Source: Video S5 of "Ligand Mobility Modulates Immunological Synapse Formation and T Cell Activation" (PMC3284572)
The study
The authors put T cells on glass-supported lipid bilayers carrying stimulatory ligands. Changing the ratio of two lipids, DMPC and DPPC, changes how freely the ligands diffuse in the bilayer; the authors then test what this does to the T cell contact and signalling.

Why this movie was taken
It is the low-mobility condition of the primary-cell experiments, which follow similar work in Jurkat cells; a companion movie shows a fluid bilayer. A mouse CD4+ T cell blast expressing ZAP70-GFP (a tyrosine kinase that joins signalling microclusters at the plasma membrane) sits on a bilayer with anti-CD3 antibody 2C11 and, according to the text, the adhesion molecule ICAM-1. Single-panel greyscale TIRF, so only fluorescence near the contact surface is seen; brighter means more ZAP70-GFP. The caption gives a length of 300 s; with 30 frames this suggests about 10 s per frame, but the methods state 0.1 s, so the interval is unsure. No clock or scale bar is visible in the supplied frames.

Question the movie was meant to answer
Where are ZAP70-GFP microclusters in the contact area, and do they move, and if so how far, how fast and in what direction?

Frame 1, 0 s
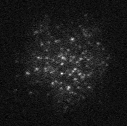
The T cell is reading an artificial antigen-presenting surface. 2C11 binds CD3ε and gathers T cell receptors into microclusters, while ICAM-1, if present as the text says, engages the integrin LFA-1 and helps the cell spread. Lck then phosphorylates the receptor's ITAMs, and ZAP70 docks on them through its tandem SH2 domains, so a ZAP70-GFP spot marks a site where triggered receptors hold the kinase at the membrane. On fluid bilayers in other work, retrograde actin flow and then dynein on microtubules carry receptor clusters inward to a central cluster, while ZAP70 moves only a short way before it disappears from them (PMC4923147). Lack of a central ZAP70 mass would therefore say less than whether clusters move. Here the receptors are tied to slowly diffusing ligand, so the experiment asks whether the cytoskeleton can still drag the clusters against that resistance.

The cell is already spread and signalling: dozens of discrete ZAP70 microclusters of unequal brightness are scattered across the contact, densest in its middle region and sparser toward the edge. Dim, diffuse ZAP70-GFP extends into irregular peripheral lobes, probably unbound kinase under thin, closely apposed membrane. The clusters have not merged into one central mass. That fits ligand holding them in place, but an early contact on a fluid bilayer could look the same, and one frame cannot show movement.

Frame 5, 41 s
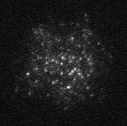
The receptor clusters are staying put while the amount of ZAP70 at some sites changes. The brightest microclusters, in the middle and near the edge, can be matched one to one, and each has shifted by less than about 1% of the contact width, with no shared inward direction. A short row of clusters just off the centre keeps its spacing while brightening. On fluid bilayers receptor clusters move inward at about 70 nm/s in the first two minutes and about 15 nm/s later (PMC3275606). If frames really are about 10 s apart, that would be roughly 0.6–3 µm by now, many times more than seen here if the contact is about 10 µm wide, so free transport is unlikely. Actin may be slipping past receptors anchored to slow ligand, or may itself be flowing slowly; actin is not visible here.

In the middle, a weak spot on the side opposite the row has brightened into a distinct cluster, while a strong central one dims modestly at the last step. The rise may mean that more ITAMs are phosphorylated there and hold more ZAP70. Single-step changes of this size at one spot are close to the measurement noise, and membrane moving nearer to or farther from the bilayer could also change the TIRF signal.

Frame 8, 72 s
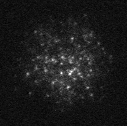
The receptor clusters remain pinned while the off-centre row gathers more ZAP70. The isolated microclusters can still be matched one to one and have moved no more than about 1% of the contact width, again with no common inward direction. In the row, the lower end brightens over three successive frames and the middle cluster with it at the last, so the strongest ZAP70 signal now sits toward the lower end, yet the row keeps its place. The kinase is therefore probably accumulating at fixed receptor sites rather than arriving with moving clusters. One cluster just below the middle also recovers over the last two steps while its neighbour directly above stays dim, but these changes are small.

A rise sustained over several frames is not what bleaching would give. Locally increased ITAM phosphorylation would explain it, though closer membrane apposition remains possible. At the periphery, diffuse signal fades from the upper-left lobe, perhaps because thin membrane there lifts from the bilayer. No central cluster has formed, but since ZAP70 tends to leave clusters before they reach the centre, the fixed positions are the stronger evidence for restraint.

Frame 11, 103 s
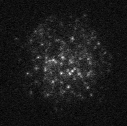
The receptor clusters stay anchored while the thin membrane around them keeps remodelling. Diffuse ZAP70-GFP fades from the lobe below the cluster field and from the lower-left margin, while the upper-left margin gains weak signal and the upper-right lobe keeps its own. Probably the cell is lifting or withdrawing membrane at some edges and pressing it onto the bilayer at another. The isolated bright microclusters still keep their positions to within about 1% of the contact width, even near these changing edges, so whatever reshapes the periphery is not dragging them inward.

ZAP70 remains unevenly shared among the fixed sites. In the off-centre row, the middle cluster dips for one frame, regains strength and ends level with the lower one. The isolated cluster below the row peaks one step before the end and then dims in place, finishing weaker than it began. The one-frame dip and peak could be noise or brief changes in kinase binding; this sampling cannot tell them apart. There is still no central cluster.

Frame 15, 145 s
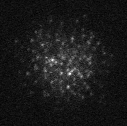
Most receptor clusters remain anchored while ZAP70 holds on at a few central sites and weakens at several outer ones. In the off-centre row, the middle and upper clusters decline, leaving the lower one strongest without the row moving. Across the cluster field, an arc of weaker clusters ends with one distinctly bright spot, though so far only in the last frame. These sites do not gain by visible merging with incoming clusters, and matched bright clusters still hold position within about 1% of the contact width. One faint spot beyond the left margin does slide by about 3%, mostly along the edge rather than inward.

Several outer clusters dim where they sit. Diffuse signal fades from the upper and right margins and partly from the upper-left, so the gain noted there was short-lived, while the lower lobe hardly changes. Probably thin edge membrane is lifting or ITAM phosphorylation is falling there. Bleaching may contribute, but would not spare the centre while the edge fades. Separate central signalling sites that stay in place still fit receptors held by slow ligand.

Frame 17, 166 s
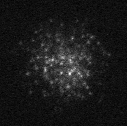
The T cell keeps its main receptor clusters anchored, while a few weak ZAP70 spots at the extreme edge slip inward. One faint spot beyond the left margin, present in every frame since 103 s, shifts by roughly 5% of the contact width, mostly in the last step, and another at the right edge moves in by about 3%. The outermost cluster toward the lower right also edges inward by about 1%. Retracting membrane or actin flow is probably carrying poorly held receptors there, although the last jump on the left could be a new site lighting up as the old one fades. Brighter outer clusters beside the same margins stay put, so this is not general transport.

In the cluster field, the bright spot of the arc loses its lead after one frame, so that gain was transient or partly noise. The off-centre row's lower cluster stays strongest and a site above the row brightens. Diffuse signal over the middle of the contact rises by about 15% in the last step, probably from added ZAP70 binding or closer membrane apposition, while the upper-left and right margins dim. No central mass has formed.

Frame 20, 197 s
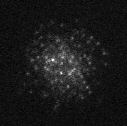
The T cell is losing contact signal at its edge while the inner clusters hold their places. Outer diffuse ZAP70-GFP falls by nearly a fifth, and the area with detectable signal shrinks by about a tenth, yet the middle stays bright. Probably thin edge membrane is lifting or retracting, or signalling is ending earlier there. Some dim outer clusters come in slightly with it: the outermost one toward the lower right and one at the upper left each creep inward by about 1% of the contact width, while brighter inner clusters do not. At the left margin the slipping spot disappears without a traceable path. At the right edge an outer and an inner site are visible together before the outer fades and the inner brightens, so a hand-over is possible there.

In the off-centre row, the lower cluster weakens overall, leaving ZAP70 more evenly spread along the row. A cluster on the opposite side of the central field brightens over successive frames to become the brightest in the contact. It does not gain by visible merging, so local ITAM phosphorylation and ZAP70 retention probably set the difference. Below the cluster field, weak ZAP70-GFP gathers briefly into a short radial streak, probably thin membrane touching the bilayer again. There is still no central cluster.

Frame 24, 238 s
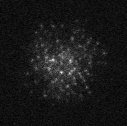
The bright receptor clusters remain in place, while several dimmer ones edge inward. The upper-left outer cluster creeps in by a further 1–2% of the contact width, at nearly right angles to the margin, and leaves its outer neighbour where it was. A cluster lower right of the field shifts by about 2%. At the outer side of the central field, a pair of spots gives way to its inner member alone, about 4% closer in than the single site that was there before; the cluster may have slipped or ZAP70 may have passed to a neighbouring site. Matched bright clusters, central and edge, still move less than about 1%, so only weakly held receptors seem to yield to cytoskeletal pull.

The off-centre row's lower cluster is the brightest in the contact by the next-to-last step, then falls back. The cluster that dominated at 197 s weakens where it sits, and another on the row's side of the central field brightens at the end. The cluster beside the row stays strong throughout. At the edge, the radial streak below the field vanishes, diffuse ZAP70-GFP briefly broadens there, then recedes. Weak signal also aligns into two short radial lines beyond the row, perhaps along membrane folds or cytoskeletal tracks. No central cluster has formed.

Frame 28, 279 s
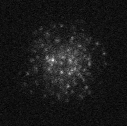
The T cell still cannot pull its main receptor clusters inward, and ZAP70 keeps being reshared among fixed sites. The cluster opposite the row, dominant at 197 s and weaker since, regains ZAP70 over several frames and ends brightest in the contact, so its earlier fading was reversible. The cluster beside the row dims in place at the end. The row's lower cluster rises and falls from frame to frame by little more than the noise and finishes slightly weaker. Probably kinase is still binding and leaving as local ITAM phosphorylation varies.

One radial line beyond the row stays where it was as a faint trace while the other fades, with no cluster seen travelling along either. In the upper-right lobe, diffuse ZAP70-GFP rises for one frame then recedes, probably a brief membrane touch. Matched bright clusters remain within about 1% of the contact width, while the dim upper-left one continues its slow inward creep by another 1–2%. No central cluster has formed. That fits slow ligand resisting transport, although only the fluid-bilayer comparison can show that mobility is the cause.

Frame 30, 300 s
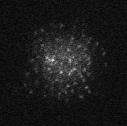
The T cell ends the recording still signalling through separate, mostly anchored receptor clusters. The cluster opposite the row stays the brightest, and ZAP70 signal spreads to its outer neighbour, which gains over both steps. Changes along the row and beside it are within the noise. Matched bright clusters again keep position within about 1% of the contact width.

Hazy ZAP70-GFP rises over the upper half of the cluster field, while the outer margin, including the upper-left edge, changes little overall. Probably the membrane there lies closer to the bilayer or more kinase is bound between the clusters. One dim spot at the upper-left edge may slip inward by 2–3%, but it is too faint to track securely. The radial line beyond the row fades and partly returns, so it looks more like intermittent membrane contact than a transport path.

Throughout the movie, ZAP70 occupancy changes far more than the position of bright clusters, and no central cluster forms. That fits slow ligand resisting cytoskeletal pull. Weak actin flow, unseen here, could look similar: in primary T cells ICAM-1 slows actin flow, most when it is immobile (PMC5778112), and ICAM-1 in this stiff bilayer should also be slow. Any speed depends on the uncertain frame interval and scale.

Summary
Anti-CD3 on the bilayer gathers T cell receptors into microclusters. Lck phosphorylates their ITAMs, and ZAP70 docks there, so each ZAP70-GFP spot marks receptors holding the kinase at the membrane. In other work on fluid bilayers, the cytoskeleton carries receptor clusters inward. At 0 s this cell is already spread, with dozens of separate clusters, and the bright ones can be followed for minutes where they sit. Through about 134 s there is no net inward shift. From about 145 s the contact's edge dims, most between 155 and 197 s, and over the whole movie the area with detectable signal falls by about a fifth. In the same second half, dim outer clusters creep inward while bright ones hold. ZAP70 is slowly reshared: one central cluster more than doubles, while isolated outer clusters lose half or more. Diffuse signal over the middle rises at 166 s and stays high. Total signal drops mainly between 166 and 217 s and partly recovers, so steady bleaching is not the main cause. No central mass forms.

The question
ZAP70 microclusters lie scattered across the contact, densest in the middle, at 0 s and still at 300 s. They are confined rather than strictly immobile. Most followed throughout shift by only 1–2% of the contact width, part of it a shared drift of about 0.8%. In the second half the tracked pattern contracts by about 2%: 9 of 46 clusters move clearly inward and one outward. The largest steady creep, at the upper left, is about 6% in 155 s, and the outermost lower-right cluster moves about 4% (72–300 s), mostly before 200 s. If the contact is about 10 µm wide and frames are about 10 s apart, that is 0.4–0.6 µm, at most about 4 nm/s, against 15–70 nm/s for receptor clusters on fluid bilayers (PMC3275606). The companion fluid-bilayer cell behaves differently within 160 s: its contact shrinks by about half, its clusters move inward several times faster, and ZAP70 gathers in a central mass. That supports a role for mobility, but it is one cell per condition. Slow ICAM-1 could also brake actin flow through LFA-1 (PMC5778112), so drag on the receptor itself is not proven. There is no scale. The companion movies match their captions at whole-second intervals (90 frames for 90 s, 40 for 160 s), which makes about 10 s per frame here likely.

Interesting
1. ZAP70 signal shifts toward the middle without bright clusters being carried there: a few inner sites and diffuse signal gain while isolated outer clusters fade (0, 166, 300 s). Signalling may be ending earlier at the edge, or the membrane may be lifting there. Confident of the pattern, unsure of the cause. A membrane dye or interference reflection, alongside labelled 2C11, would separate these.

2. Inward creep is confined mainly to dim, outer clusters and begins as the edge dims (from about 124–145 s). Small receptor clusters may have too few ligand bonds to resist actin flow, or retracting membrane may carry them. At the lower right, the creeping cluster sits at the end of a line of clusters visible by about 155 s, so a fibre or fold could guide it. Moderate confidence in the creep, low in the guide; image F-actin and labelled receptor together, then inhibit myosin II or dynein.

3. ZAP70 at fixed sites changes over tens of seconds to minutes, so a receptor cluster may outlast a period of kinase occupancy. Confident of the slow rises and falls. The faster, frame-to-frame flicker is mostly no larger than the noise, so it does not show kinase exchange. Two-colour imaging of receptor and ZAP70 at a higher frame rate, photobleaching recovery, and Lck or phosphatase inhibition would test it.

